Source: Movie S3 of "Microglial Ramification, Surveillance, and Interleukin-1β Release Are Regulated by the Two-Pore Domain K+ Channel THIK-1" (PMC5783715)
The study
The authors image and patch-clamp microglia in acute rodent hippocampal slices and in vivo, to test how purinergic P2Y12 receptors and potassium channels relate to two kinds of process movement: ongoing surveillance and directed movement toward damage or ATP.

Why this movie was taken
It tests two drugs on directed motility. Both panels show a P12 rat hippocampal slice with a pipette holding 1 mM ATP at the grid centre. Left: PSB-0739 (5 µM), a P2Y12 blocker. Right: tetrapentylammonium (TPA, 50 µM), a two-pore domain potassium channel blocker used here against THIK-1. There is no drug-free panel. White is thresholded isolectin B4-Alexa 594 label, which marks microglia and also blood vessels; each frame is a maximum projection of 21-31 planes 2 µm apart. The pipette also contains Alexa 488, so central signal may be dye. Green circles are 2 µm apart; the red polygon, drawn by software, joins the labelled microglia nearest the tip. Stacks were taken every 30 s; the printed clock runs 0 to 17 min.

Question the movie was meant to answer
How do microglial processes behave around an ATP source in each drug?

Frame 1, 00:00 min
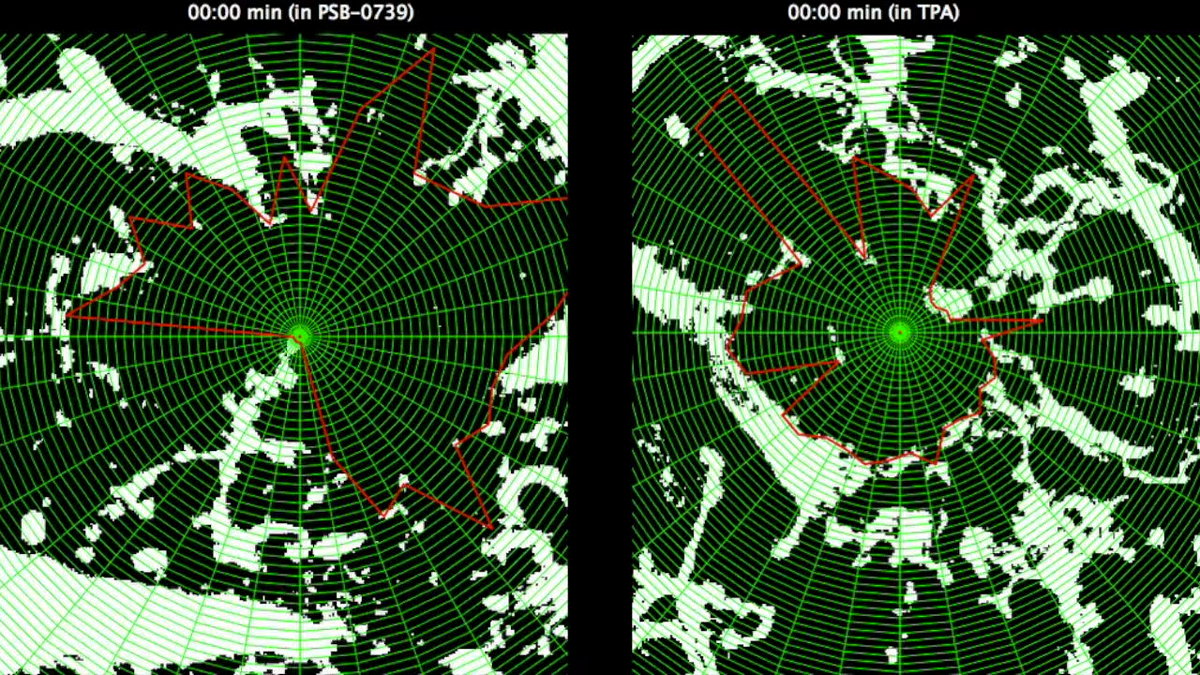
Microglia are the brain's resident immune cells. Each holds a ramified set of thin processes that constantly extend and retract through the surrounding tissue. From other work, ATP leaking from damaged cells, together with the ADP that ectoenzymes make from it, activates the Gi-coupled P2Y12 receptor and steers process tips up the gradient, so the processes converge on the source within minutes. P2Y12 activation also evokes a potassium current, and THIK-1 is the candidate channel. The two panels therefore ask whether attraction needs the receptor (PSB-0739), the potassium conductance (TPA), or both.

At the start, neither slice shows a closed ring of processes around the tip. In TPA, branched microglia surround a mostly empty zone, with the nearest labelled fronts roughly 10-30 µm from the source in different directions; a rounded piece of cell body or process lies closest, its near edge about 10 µm away. In PSB-0739, the space is wider and more irregular, except for one labelled strand that already reaches the tip. That strand could be a process there by chance or pipette dye, so it is not evidence of attraction. The broad, smooth bands are probably vessels, which should stay put and serve as fixed landmarks. Responsiveness cannot be judged from a single time point; inward movement of the process tips is the test.

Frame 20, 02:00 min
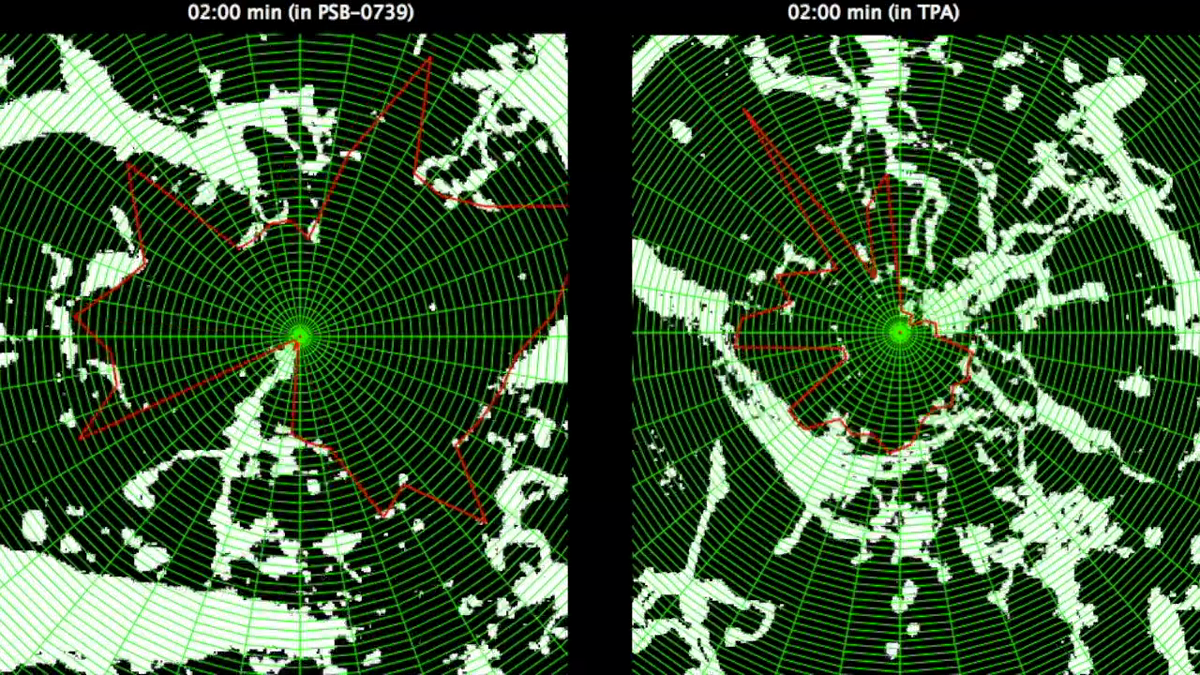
In TPA, microglial processes are already growing toward the ATP source, so with this channel blocker present the cells can still read the gradient and steer. Above the tip, a branch turns inward within the first 30 s, bringing its end from about 32 to 24 µm from the source; it then becomes two roughly parallel processes whose tips reach about 19 µm, so growth is fastest at the outset. The nearby rounded piece enlarges from the first stack on, joins the labelled branch behind it and spreads into ragged, fine protrusions, moving its near edge from about 10 to 5 µm. Some of the most central signal could be dye. Advance elsewhere is smaller, and the vessel-like bands stay in place, so the slice has not simply drifted. Probably, P2Y12 signalling is driving actin-based extension at the process tips.

In PSB-0739, most fronts stay put, as expected if P2Y12 is needed, although one process above the tip reaches inward from about 25 to 21 µm after 01:00. This panel's 01:00 stack repeats the opening one, so it adds no time point. The polygon's jumps largely follow label fragments crossing threshold. Two minutes is too short to exclude a slow response.

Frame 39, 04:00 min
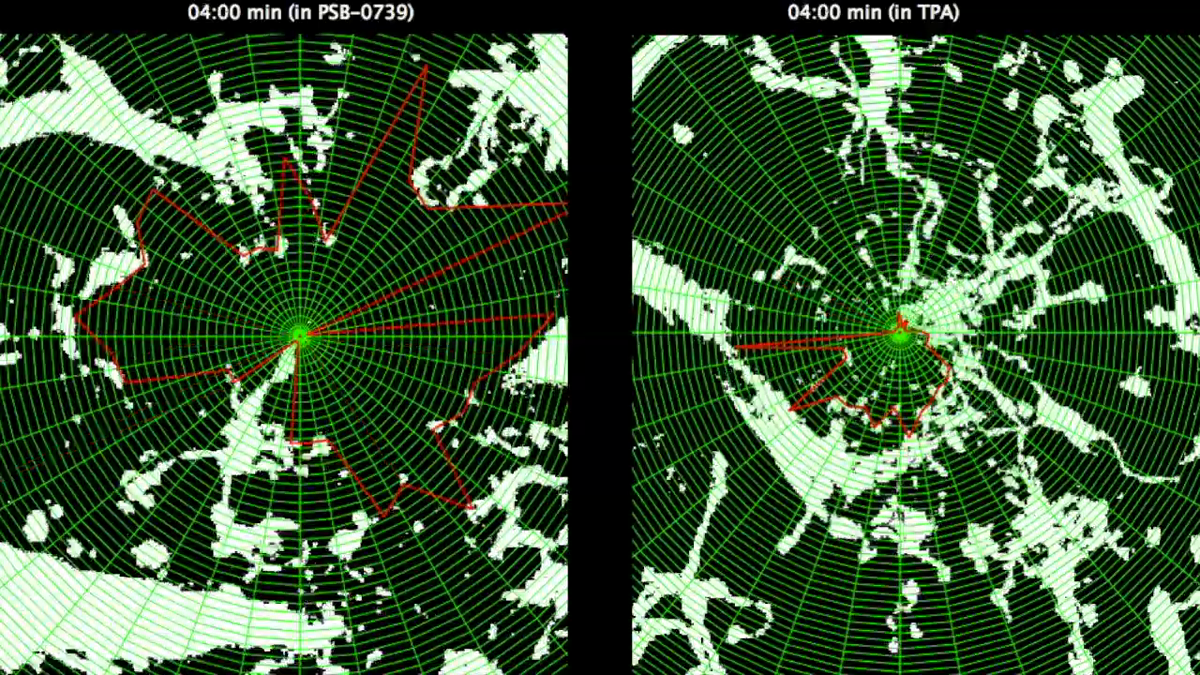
In TPA, microglial processes are converging on the ATP source from several directions, so the response is now shared rather than confined to one branch. Small specks of label appear across the zone 10-30 µm from the source, nearly all the way round; they are probably the tips of many fine processes, since ATP acting on P2Y12 is known to extend processes with bulbous ends (PMC7769883). The process from above pauses near 20 µm and is joined to the central labelled mass only by about 4:00. That mass opens into a lacy mesh of fine protrusions, while thin processes on its outer side thicken and point inward. Below the tip, the main front moves from roughly 22 to 14 µm. The side facing the vessel-like band lags, perhaps because few processes start there. Cells thus still extend in the right direction with TPA present, probably by local P2Y12-driven actin growth that does not require a large THIK-1 current.

In PSB-0739, there is no comparable convergence, but movement inward is not absent. The process above the tip gains about another 4 µm, to roughly 18 µm, partly as detached fragments, and fragments on the lower far side shift inward by about 4 µm. This could be surveillance or weak residual attraction. The polygon's new spikes to the centre have no process beneath them and are probably pipette signal.

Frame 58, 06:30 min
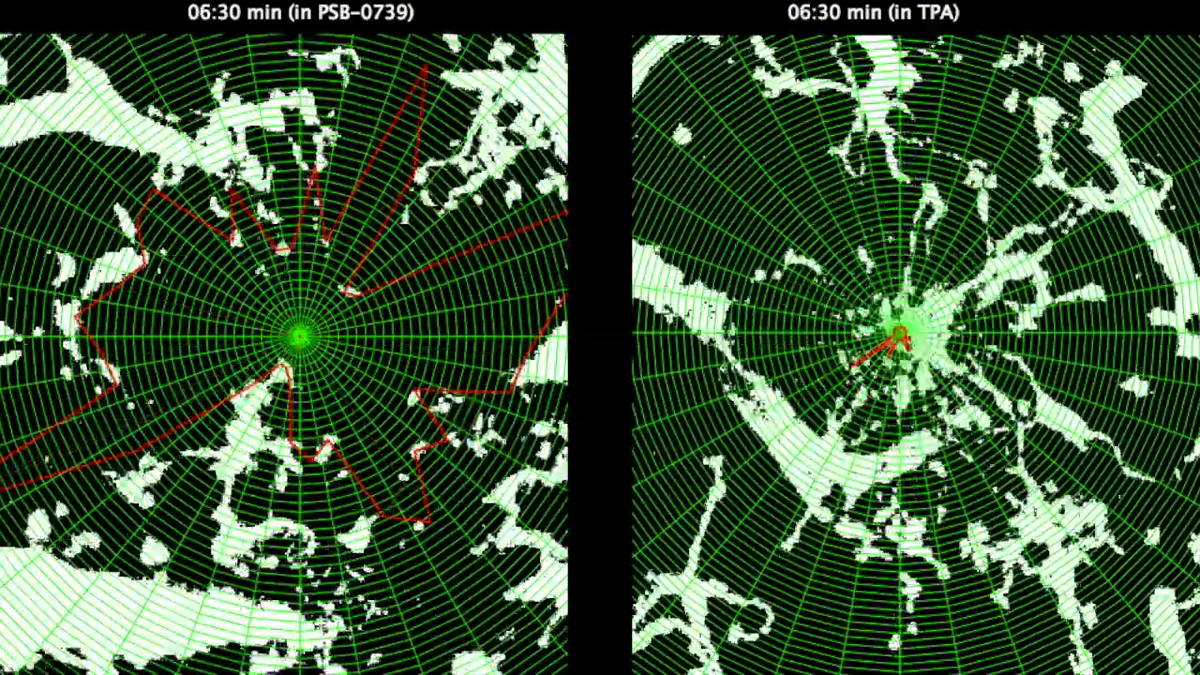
In TPA, microglial processes now nearly enclose the ATP source, so directed motility carries through to arrival with the channel blocker present. Label moves inward as a wave: it peaks 20-30 µm out at about 4:30 and 10-20 µm out at about 6:00, then gathers within 10 µm by 6:30, which fits a front of fine process tips travelling inward at several µm/min. Lower-side processes close in last, leaving one gap of roughly 7 µm facing the vessel-like band. The process from above straightens into a continuous strand by about 5:30, then thins and starts to break up by 6:30. Processes are probably carrying membrane and cytoplasm into their leading ends, leaving shafts too thin to pass threshold. Dye may add to the central signal, but it would not explain these changes farther out.

In PSB-0739, no ring forms. The strand at the tip holds until about 5:30 and then withdraws to about 6 µm. Above the source, fragments ahead of a process come within 12-15 µm around 5:00 but fall back to 15-18 µm. Lower far-side fragments appear up to 10 µm closer, at about 24 µm, and one appears at about 13 µm. Weak, unsustained inward movement therefore occurs, without organised arrival.

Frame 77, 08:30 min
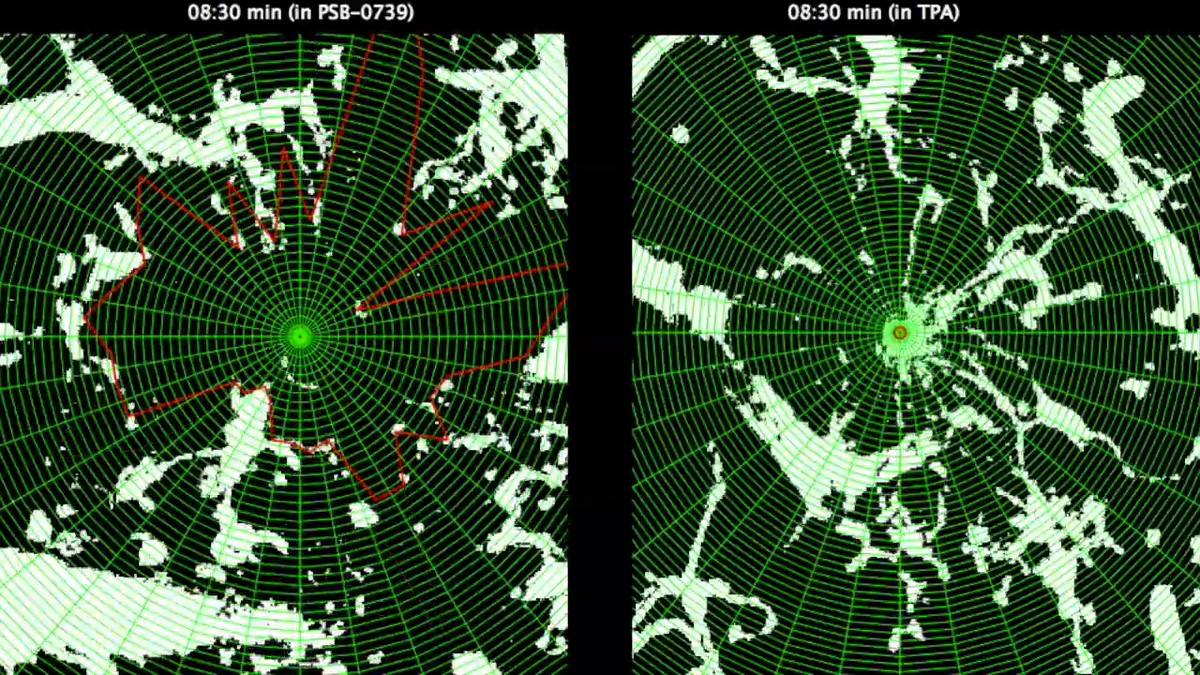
In TPA, microglial processes complete the enclosure of the ATP source, so chemotaxis runs to completion with the channel blocker present. The last gap, facing the vessel-like band, closes by about 7:00, and label then fills most of the zone within about 10 µm of the tip on every side. The polygon now hugs the tip, although dye could exaggerate that last step. From 7:30 the gathered ends pack into a smaller cluster, while the processes behind them become thin, straight, beaded strands and the broader cell branches stay in place. Cells are therefore probably shifting membrane into their tips, not migrating.

In PSB-0739, the opposite happens at the nearest process: its end withdraws from about 6 to 10 µm by 7:30 and to about 12 µm by 8:00, leaving only small fragments nearer the tip. Behind it, a loop breaks up while a thin side branch lengthens away from the source. These microglia are thus alive and remodelling, but apparently without ATP guidance, as expected if surveillance does not need P2Y12. The lower far-side fragments make no further approach, which weakens the earlier hint of slow attraction.

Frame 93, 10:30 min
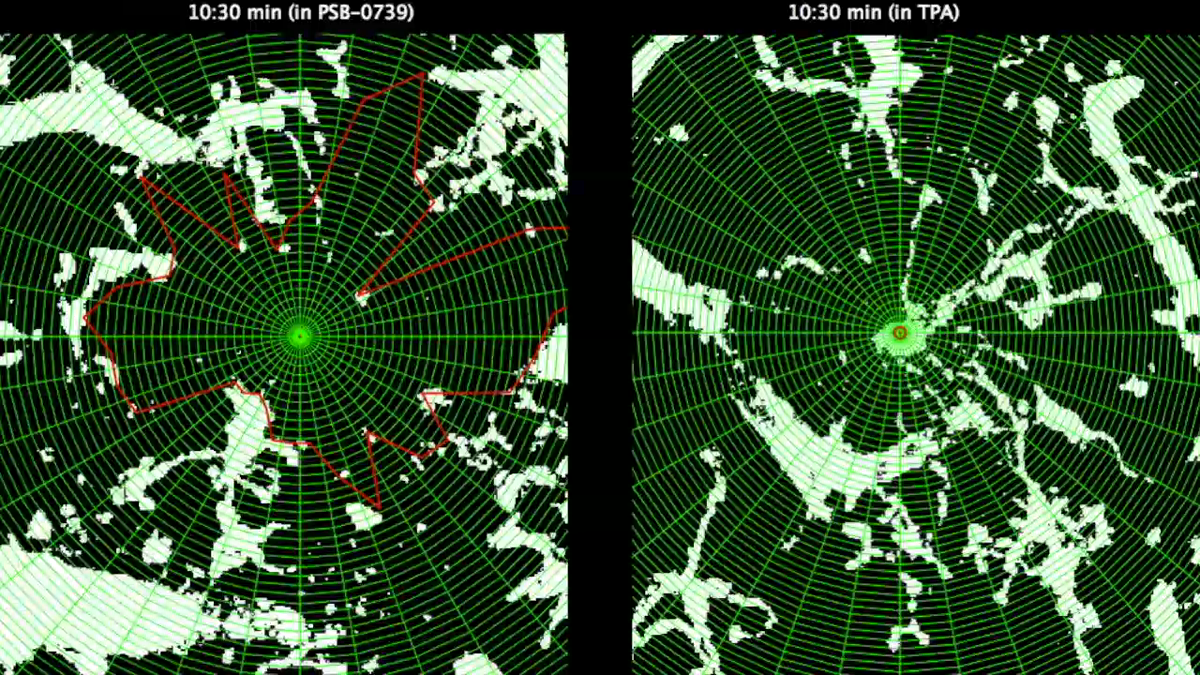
With TPA present, microglia now hold their processes at the ATP source and make the cluster more compact, so channel block has not prevented arrival or retention. The lacy mesh beside the tip pulls into a denser central patch, label thins out beyond about 5 µm, and the shafts behind become thinner and more beaded. The larger branches stay in place, which still favours redistribution of membrane into the leading ends over cell migration, though dye may add to the patch.

In PSB-0739, microglia keep remodelling without converging. The process above the source loses the pieces ahead of it, so its front falls back from about 19 to 25 µm and the earlier inward excursion is undone. On the far end of the nearest cell, a blunt lobe splits and a fine curved branch extends away from the source by 10:00, then largely breaks up by 10:30, which looks like a surveillance excursion. That cell's source-facing end recedes slightly, from about 12 to 14 µm. One process on the upper flank does lengthen inward by about 6 µm, to roughly 31 µm, and persists from 09:00. Alone, it could be surveillance or residual attraction, perhaps through incomplete block.

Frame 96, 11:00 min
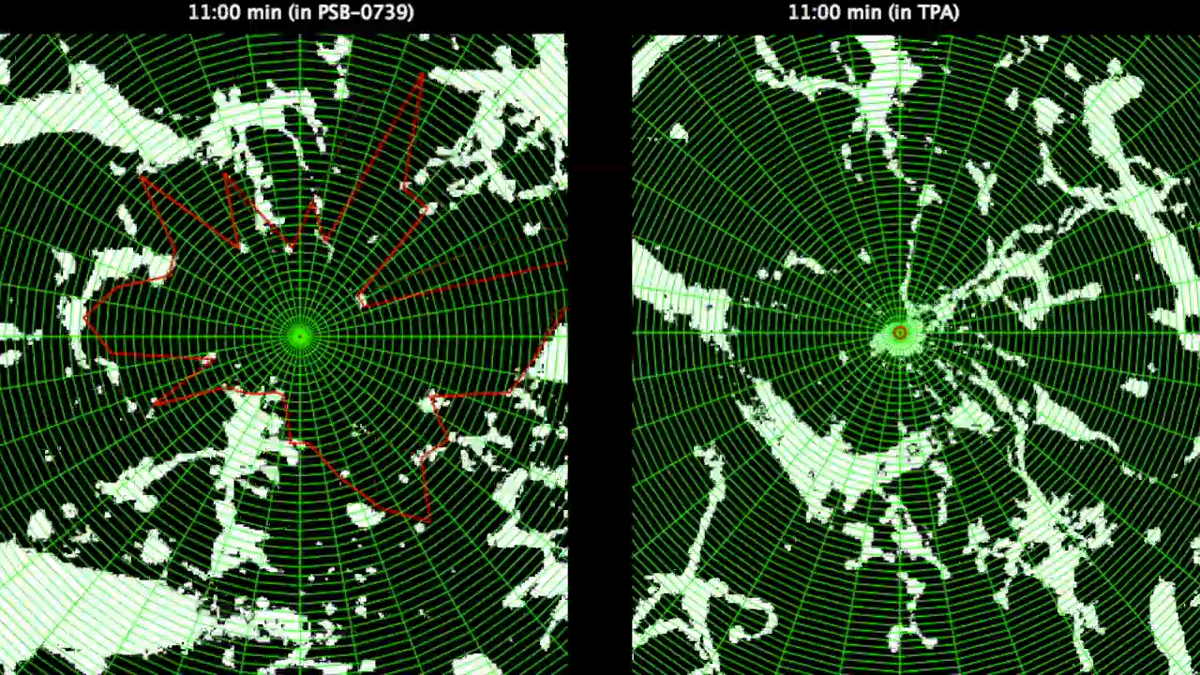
With PSB-0739, microglia still make no coordinated approach to the ATP source, which supports a need for P2Y12 signalling in steering. The nearest cell's source-facing end, about 14 µm from the source, broadens slightly and puts a short spur and a few specks ahead of itself without a clear net advance, and the side loop behind it breaks up further. The process from the upper flank thins near its end but stays at about the same radius, so its earlier extension is not continuing. The polygon's new inward spike comes from a faint fragment that was already there becoming large enough to be counted.

With TPA, processes keep the source enclosed. The shaft from above becomes more continuous up to the central cluster while the larger branches stay in place, so its earlier gaps were probably thin stretches below threshold, not severed processes.

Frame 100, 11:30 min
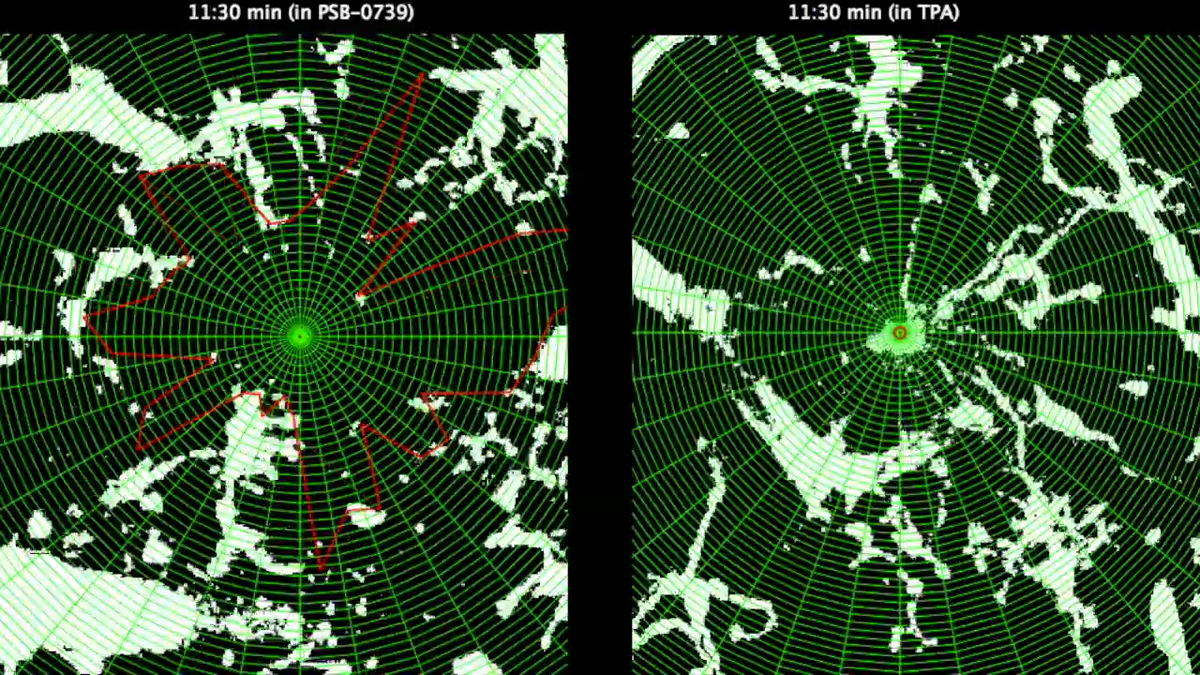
With PSB-0739, microglia keep reshaping individual processes without organising them around the ATP source, so the motile machinery works while guidance still appears to be missing. On the flank away from the nearest cell, a blunt process end forks, and one prong advances about 3-4 µm inward. The nearest cell puts out a thin branch at its far end, running roughly sideways to the source, while its source-facing edge becomes notched without a net advance. One inward prong alongside a sideways branch fits surveillance better than shared attraction, although weak residual guidance remains possible. The polygon's large shifts below the source mostly reflect small fragments being gained or lost from the count.

With TPA, processes stay gathered at the source, and the long shafts thin and fragment again while the larger branches hold position. This renewed fragmentation supports thin processes hovering near threshold. Retention therefore continues with the channel blocker present.

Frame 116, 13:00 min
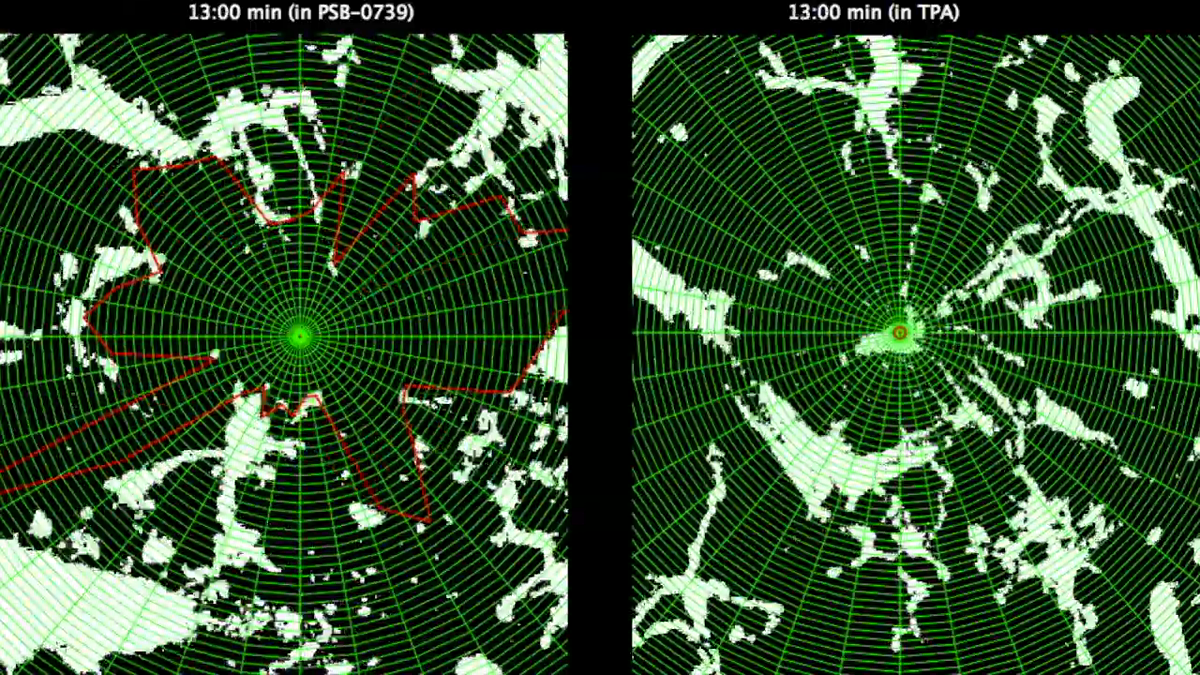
With PSB-0739, microglia reverse their recent excursions instead of building on them, which is how unguided surveillance should behave. The inward prong of the forked process, on the flank away from the nearest cell, withdraws by 12:00, weakening its earlier reading as possible residual attraction. The nearest cell's sideways branch lasts until about 12:30, then shortens to a stub by 13:00. Its source-facing side curls out a small process that changes shape, but makes no clear net advance. A second prong above the source becomes more continuous without drawing others in. Extension and retraction therefore persist, while tips near the source gain no lasting inward bias, probably because P2Y12 is blocked. The polygon's long outward spike comes from small fragments dropping out of the count.

With TPA, processes remain at the source but no longer surround it evenly. The cluster shrinks on its other sides and stretches about 13 µm toward the vessel-like band, perhaps along the pipette, while the mesh linking it to the branch beside the tip breaks, leaving that branch's end several µm away. Larger branches hold position. Arrival is therefore being followed by consolidation into one patch, with retention about six minutes after closure.

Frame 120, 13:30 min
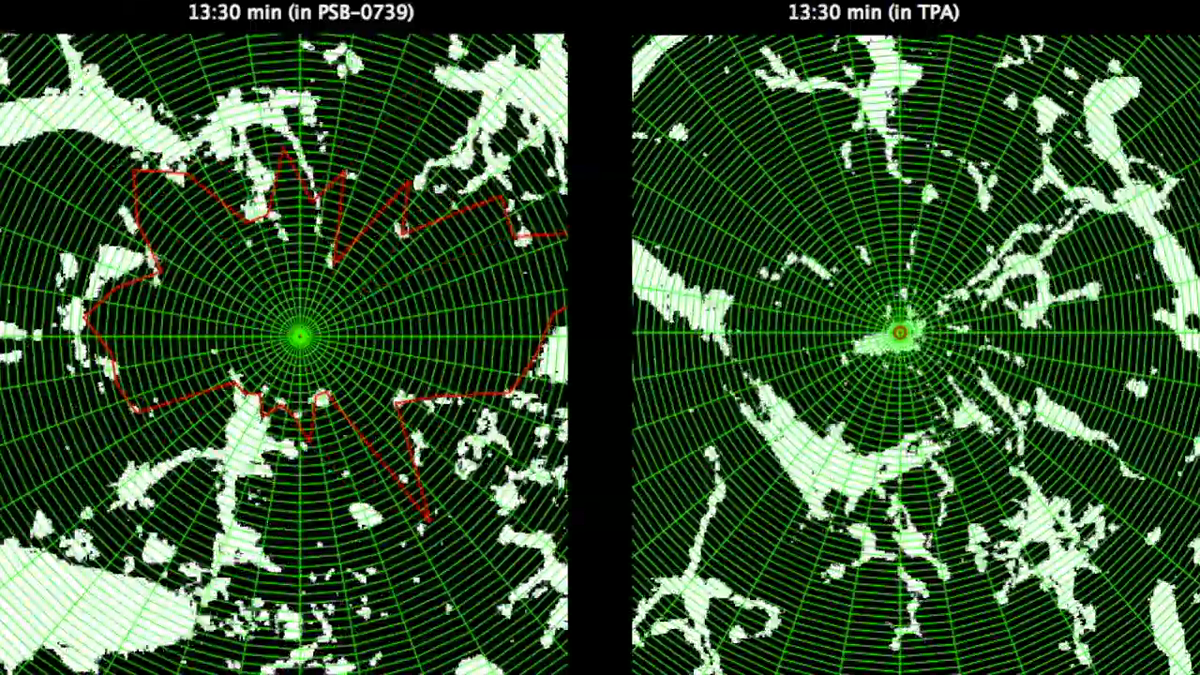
With PSB-0739, microglia continue small, local remodelling and still gain no shared advance on the ATP source. The nearest cell pushes a short, spiky protrusion from one corner of its source-facing end, while the curled process beside it breaks into pieces, leaving an isolated tip at about the same radius. Extension at one point and loss next to it cancel out, so that end makes no net approach. Above the source, the hooked process end shortens into a blunt knob with a few fragments beyond it. The neighbouring thin prong reaches perhaps 1-2 µm farther inward but becomes beaded, too little to count as attraction. Actin turnover thus probably continues without a P2Y12 signal to bias it. The polygon's long outward spike disappears as its boundary is reassigned, not because processes moved in.

With TPA, the cluster at the source and the larger branches are essentially unchanged; only the thin shafts flicker. The gathered processes are therefore still retained with the channel blocker present.

